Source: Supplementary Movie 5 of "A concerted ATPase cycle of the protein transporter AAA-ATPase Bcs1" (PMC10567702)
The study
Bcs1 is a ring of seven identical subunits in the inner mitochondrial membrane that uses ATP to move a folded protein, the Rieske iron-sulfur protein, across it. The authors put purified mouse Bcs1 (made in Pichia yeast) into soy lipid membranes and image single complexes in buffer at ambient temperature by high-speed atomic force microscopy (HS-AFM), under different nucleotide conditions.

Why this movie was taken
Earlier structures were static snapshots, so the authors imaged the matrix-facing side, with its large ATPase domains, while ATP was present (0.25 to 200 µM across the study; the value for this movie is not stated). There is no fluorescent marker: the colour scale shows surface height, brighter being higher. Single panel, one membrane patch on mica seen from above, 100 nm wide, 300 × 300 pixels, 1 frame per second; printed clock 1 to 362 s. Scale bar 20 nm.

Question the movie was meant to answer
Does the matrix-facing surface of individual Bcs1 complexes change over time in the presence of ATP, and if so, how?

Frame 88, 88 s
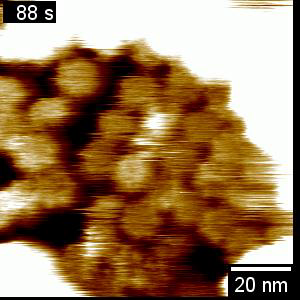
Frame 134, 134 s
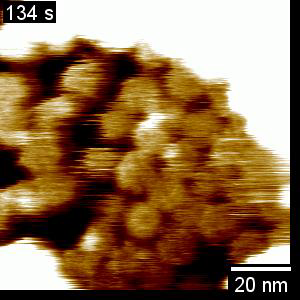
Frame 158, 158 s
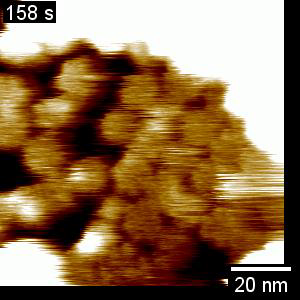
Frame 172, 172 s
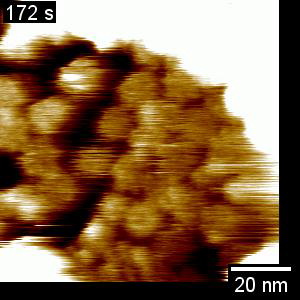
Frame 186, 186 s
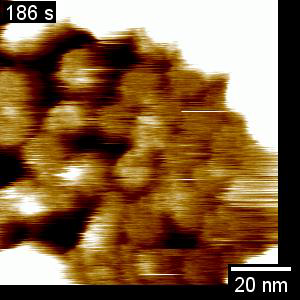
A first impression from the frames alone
The flat waits are not random: most are 17–32 s, a few are 2–8 s, and none falls between. From the visits recorded in the notes, the 15 flat waits after the first visit are about 19, 32, 2, 24, 8, 27, 24, 17, 7, 21, 23, 28, 21, 8 and 6 s. The ten long ones average about 24 s with a spread of only about 4–5 s. A single random step would give an exponential spread with many short waits. Regular waits suggest several hidden steps in series before the ring can open, for example hydrolysis or product release at several of the seven sites. My notes called the waits irregular chance steps; these numbers weaken that. It is one ring and 15 waits. The first 50 s had no recorded visit and are left out, and a partial rise at 169 s is counted as flat.

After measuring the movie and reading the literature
One ring's regular-looking waits fit chance
A ring-shaped protein machine seemed to wait a fairly fixed time between openings, but that rested on 15 waits with three openings left out; with them added, and with what is probably the same ring in a second movie and nine rings in a third, the waits cannot be told from chance.

Bcs1 is a seven-part ring that sits flat while holding ATP and rises briefly after hydrolysis. Flat waits of nearly fixed length would mean several hidden steps before each rise. The first reader saw this in one ring: ten waits near 24 s, five of 2-8 s, nothing between.

What cannot be tested comes first: the ATP level is not stated, and one frame per second hides short openings. Nucleotide is not seen, so any mechanism is inference.

The ring's brightness is cleanly two-state, and every listed visit is there. Three more events cross the same line, at 67, 77 and 169 s, and show a bright or partly bright ring. With them 1 of 18 waits lies in the 9-16 s gap, and the evidence against chance falls from p 0.007 to about 0.04. The two-group look is only narrowed: ten waits still lie at 15-28 s and none at 9-14 s, and a strict threshold empties the old gap again. But a central hole this wide appears in about a quarter of random lists. The flat first 49 s, excluded by the reader, cannot be blamed on blur, since a neighbour opens at 11, 24 and 26 s; counting it gives p 0.14.

Movie 6 offers a test. Its field matches the end of Movie 5 (0.81, against 0.46 for the start and 0.47 for Movie 7), and its active ring falls on this one, so it is very probably the same molecule. Its four waits are 11, 51, 6 and 43 s: one in the gap, two far beyond the regular class. Together, 22 waits give p 0.17 (0.12-0.28 over thresholds). Openings are shorter there, so conditions may differ.

In Movie 7, 20 of 77 waits from nine rings lie at 9-16 s, where chance predicts 19, and spread within rings is not unusually small (p 0.17). One ring of nine is fairly regular, at 1-10 s. These events were not checked by eye, and an ATPgammaS movie gives 1.8% false disc-frames.

The paper's line scans, with hundreds of dwells, show a single exponential near 5.6 s, and it disfavours one-by-one hydrolysis.

This ring's waits average 14.6 s. The paper's saturating rates sampled once per second would give 12-31 s, but its multi-second openings do not fit those rates, so it may truly be slow. That concerns rate, not regularity. Regular hidden steps are not supported; weak regularity in single rings is not excluded.

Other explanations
(1) Several hidden steps in series, e.g. hydrolysis at several sites (about 10%). FOR: Movie 5 CV 0.65, gamma shape 1.7; one Movie 7 ring (128,155) CV 0.48, p 0.009, 1 of 9, uncorrected. AGAINST: Movie 6 waits, the 49 s lead, pooled Movie 7, the paper's exponential dwells. Mechanism untested: no nucleotide is seen.
(2) Two real classes of wait with an empty gap (about 6%). FOR: none of 18 in 9-14 s; p about 0.04 for 9-16 s, post hoc. AGAINST: 11 s in Movie 6, 20 of 77 waits in Movie 7, hole test p 0.24.
(3) Rate of this ring drifting with ATP use, tip force or tip state, shaping the waits (about 4%). FOR: openings shorter in Movie 6. AGAINST: no clear evidence either way; lag-1 correlation -0.27, n=18, uninformative.
(4) Scan or display artefact creating the visits (about 2%). AGAINST: no repeated frames, ring-shaped difference image, clean two-state histogram; the ATPgammaS false-event rate of 1.8% limits this.
Separate from regularity: the ring may truly be slower than the paper's average; not settled.

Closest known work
PMC10567702 (source, opened): same protein and same waiting state, hundreds of dwells, single exponential, and multi-step hydrolysis discussed and disfavoured; differs in pooling line scans instead of one ring at 1 Hz. Nothing established is left as new. PMC11143374 (opened at passages): cryo-EM of Bcs1L during hydrolysis, subunits uniformly ATP or ADP; no single-ring waits in those passages. PMC12219900 (opened at passages): substrate-bound structures, cites the source for concerted change; no dwell data there. PMC3572133 (not opened, abstract): non-exponential dwells in myosin V, the general idea of hidden steps.

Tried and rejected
First candidate ring at (132,171): its visits do not match the list; (142,219) does. Dropping each omitted event singly: p 0.02-0.05, so no single one carries the change; without 67 the gap is empty again. Other Movie 5 rings: neighbour (132,171) CV 1.1-1.2; (188,215) CV 0.44 but 7 waits, p 0.02 uncorrected; the two together p 0.32. Earlier wording that the long class disappears was withdrawn: ten waits of 15-28 s remain. ATP dependence: not testable.

